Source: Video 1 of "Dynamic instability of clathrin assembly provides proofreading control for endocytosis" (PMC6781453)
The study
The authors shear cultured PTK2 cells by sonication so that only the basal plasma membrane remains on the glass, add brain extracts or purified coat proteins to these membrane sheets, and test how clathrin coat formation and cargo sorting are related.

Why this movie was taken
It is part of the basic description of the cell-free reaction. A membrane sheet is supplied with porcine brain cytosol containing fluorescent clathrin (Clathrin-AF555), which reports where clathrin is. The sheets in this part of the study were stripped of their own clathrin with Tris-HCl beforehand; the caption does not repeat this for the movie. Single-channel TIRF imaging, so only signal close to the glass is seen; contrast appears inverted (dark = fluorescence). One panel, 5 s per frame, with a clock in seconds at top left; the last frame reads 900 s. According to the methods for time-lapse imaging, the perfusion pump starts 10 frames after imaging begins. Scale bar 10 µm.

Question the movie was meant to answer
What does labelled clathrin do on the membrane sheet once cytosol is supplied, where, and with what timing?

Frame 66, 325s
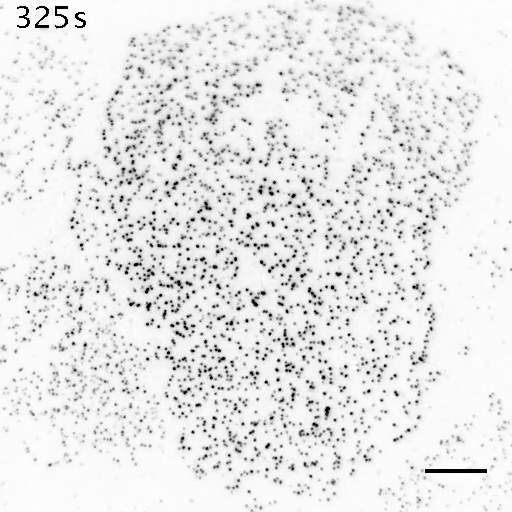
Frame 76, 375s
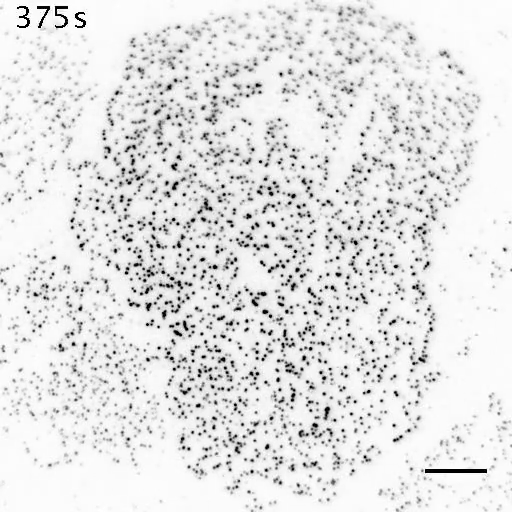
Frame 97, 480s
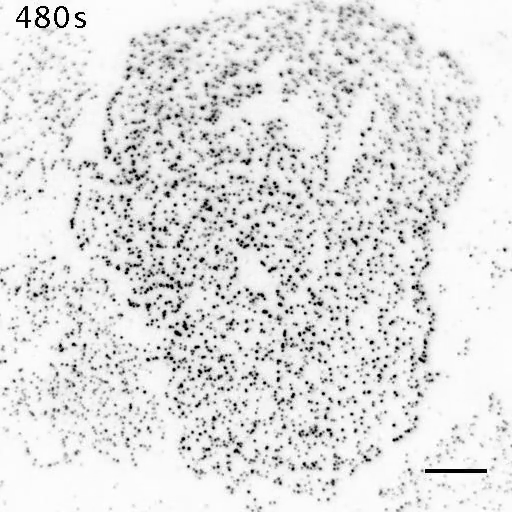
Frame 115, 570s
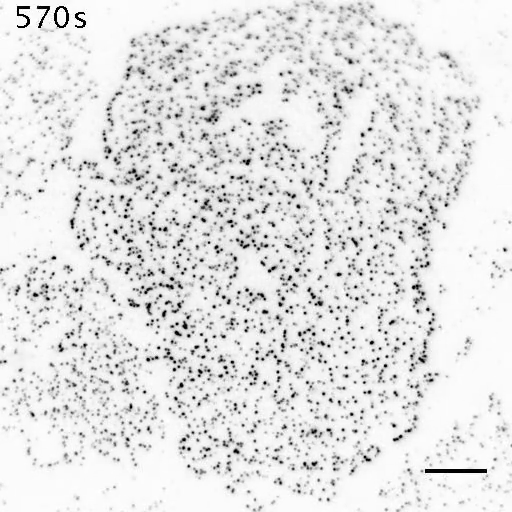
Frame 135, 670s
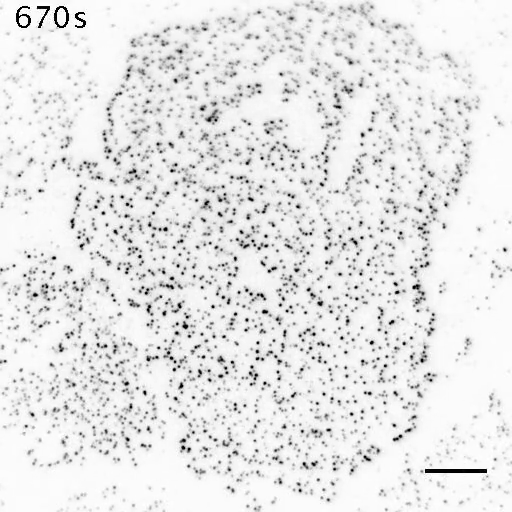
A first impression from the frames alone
Adjoining sheets in one bath run on different schedules. Seen: the main sheet peaks near 450 s, the lower neighbour near 565 s, and puncta beyond that neighbour become visible only after about 400 s. The neighbour is still gaining while the main sheet loses, which argues against one shared cause for the turnover, such as a bath change, a focus shift or uniform bleaching. Inference: each sheet may carry its own clock, set by its remaining PI(4,5)P2, cargo, bound adaptor or phosphoinositide turnover. Uneven flow or illumination could also shift the timing.

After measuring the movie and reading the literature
Some neighbouring membrane sheets dim at different times
In two movies, some bare cell membranes lying micrometres apart in one bath build protein spots and then dim on different timetables, while others keep step, so the bath alone does not set the timing; why is untested.

What cannot be tested comes first: these movies carry no signal for actin, depth, PI(4,5)P2 or adhesion, so the proposed clock inside each sheet is untested. What is seen is narrower. When brain cytosol reaches stripped membrane, clathrin gathers into spots that later dim. In Video 1, one of three sizeable neighbours does this on another timetable from the main sheet. The main sheet peaks at 440 s and falls to 0.54; the lower-left neighbour climbs until about 555 s and ends at 0.80. The other two peak at 455 s, in step with the main sheet.

The outlier is not late in starting. Its spots appear at least as early as the main sheet's and their number stays flat. It fills longer and dims less. A small patch at the bottom edge is truly late, but about 20 fast-rising spots cannot separate late growth from membrane settling onto the glass.

Could this be position or bleaching? None of 1551 overlapping windows of the same shape inside the main sheet behaves like the neighbour, and all eight sectors of its rim peak at 430-455 s. Spots of equal brightness still differ. Against this, small areas near the main sheet's hole peak as late as 555 s, brighter areas dim more, and sheet identity adds little to a tile model (R2 0.28 to 0.34). The difference is one of sheet averages.

Video 2, following the cargo TfR, repeats it: 11 of 15 sheet pairs have separate peak times, though only 3 of 6 touching pairs. Across one gap the peak moves from 620-755 s to 365-405 s, and the early sheets lose spots while their membrane remains. Position alone explains half the variance there; sheet identity raises it to 0.74. In Video 2 assembly and peak keep the same order, unlike the early-rising, late-dimming sheet of Video 1, so the movies agree on sheet-specific timing but not on which step differs. TfR level does not significantly order six sheets.

The paper attributes dimming to actin-dependent invagination because latrunculin A blocks it. I infer that this step may be slow in the outlier, but spot width shows no change. The paper, the nearest known work, shows variation as SD over more than 12 sheets and single pits that never dim. What is left as new is the side-by-side difference within one bath: a modest new case of known variability. A test would image clathrin with actin and PI(4,5)P2 probes over many neighbouring sheets, with flow direction and beam profile recorded.

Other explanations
1) Bleaching under an uneven beam (about 8%, lowered after). For: brighter tiles in main decay more (rho -0.39); decay weakens slightly away from main's centre (rho 0.18 for end value); beam profile unknown. Against: 8 of 8 rim sectors of main, including the one facing LL, peak at 430-455 s; upper left is peripheral and dim yet ends at 0.54; ratio does not follow distance (rho 0.06, p=0.15, overlapping discs). 2) Delivery or flow gradient (about 8%). For: position alone explains R2 0.49 in Video 2, flow direction unknown. Against: LL starts no later; sheets are micrometres apart in a 10 x 2 x 0.2 mm chamber; step at the gap. 3) Height above glass, overlying membrane or partial detachment (about 14% for LL). No independent height signal, so not excluded; for the bottom patch it is as likely as late nucleation: 21 spots, median rise 85 s against 155-225 s elsewhere. 4) Focus, drift, display: rejected.

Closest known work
Nearest: PMC6781453 (source, opened). Same assay and movie; reports pooled variation between sheets and actin-dependent decay, and single pits without decay. Left as new: only that sheets sharing one field and bath can differ in average timing, with the change at the sheet edge in Video 2. PMC4161027 (opened at sheet passages): same PTK2 sheet assay; cytosol genotype alters actin-coupled invagination; there the cytosol, not the sheet, varies, and samples are fixed. PMC5674896 (opened by keyword): says actin dependence of endocytosis varies between cell types and conditions; not sheet timing. PMC3924242 and PMC2731173: abstracts only. The original assay paper (Wu et al. 2010) was not found in the index and is unread.

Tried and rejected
Delayed delivery to LL: rejected, spots appear as early as in main. 'Every sheet on its own schedule': rejected, 2 of 3 neighbours match main and 3 of 6 touching pairs in Video 2 are not separated. Focus/drift: rejected. Brightness alone: rejected by matched bins, though brightness does correlate with decay inside main. Peripheral position alone: rejected by rim sectors and window null. Cargo level as sole clock: not supported, underpowered. Advancing edge of the bottom patch: no trend (p=0.22, 0.25). Spot widening during decay: not seen. Right-hand spots: interval 375-735 s, too wide to use. First combined script gave no output, rerun as checks.

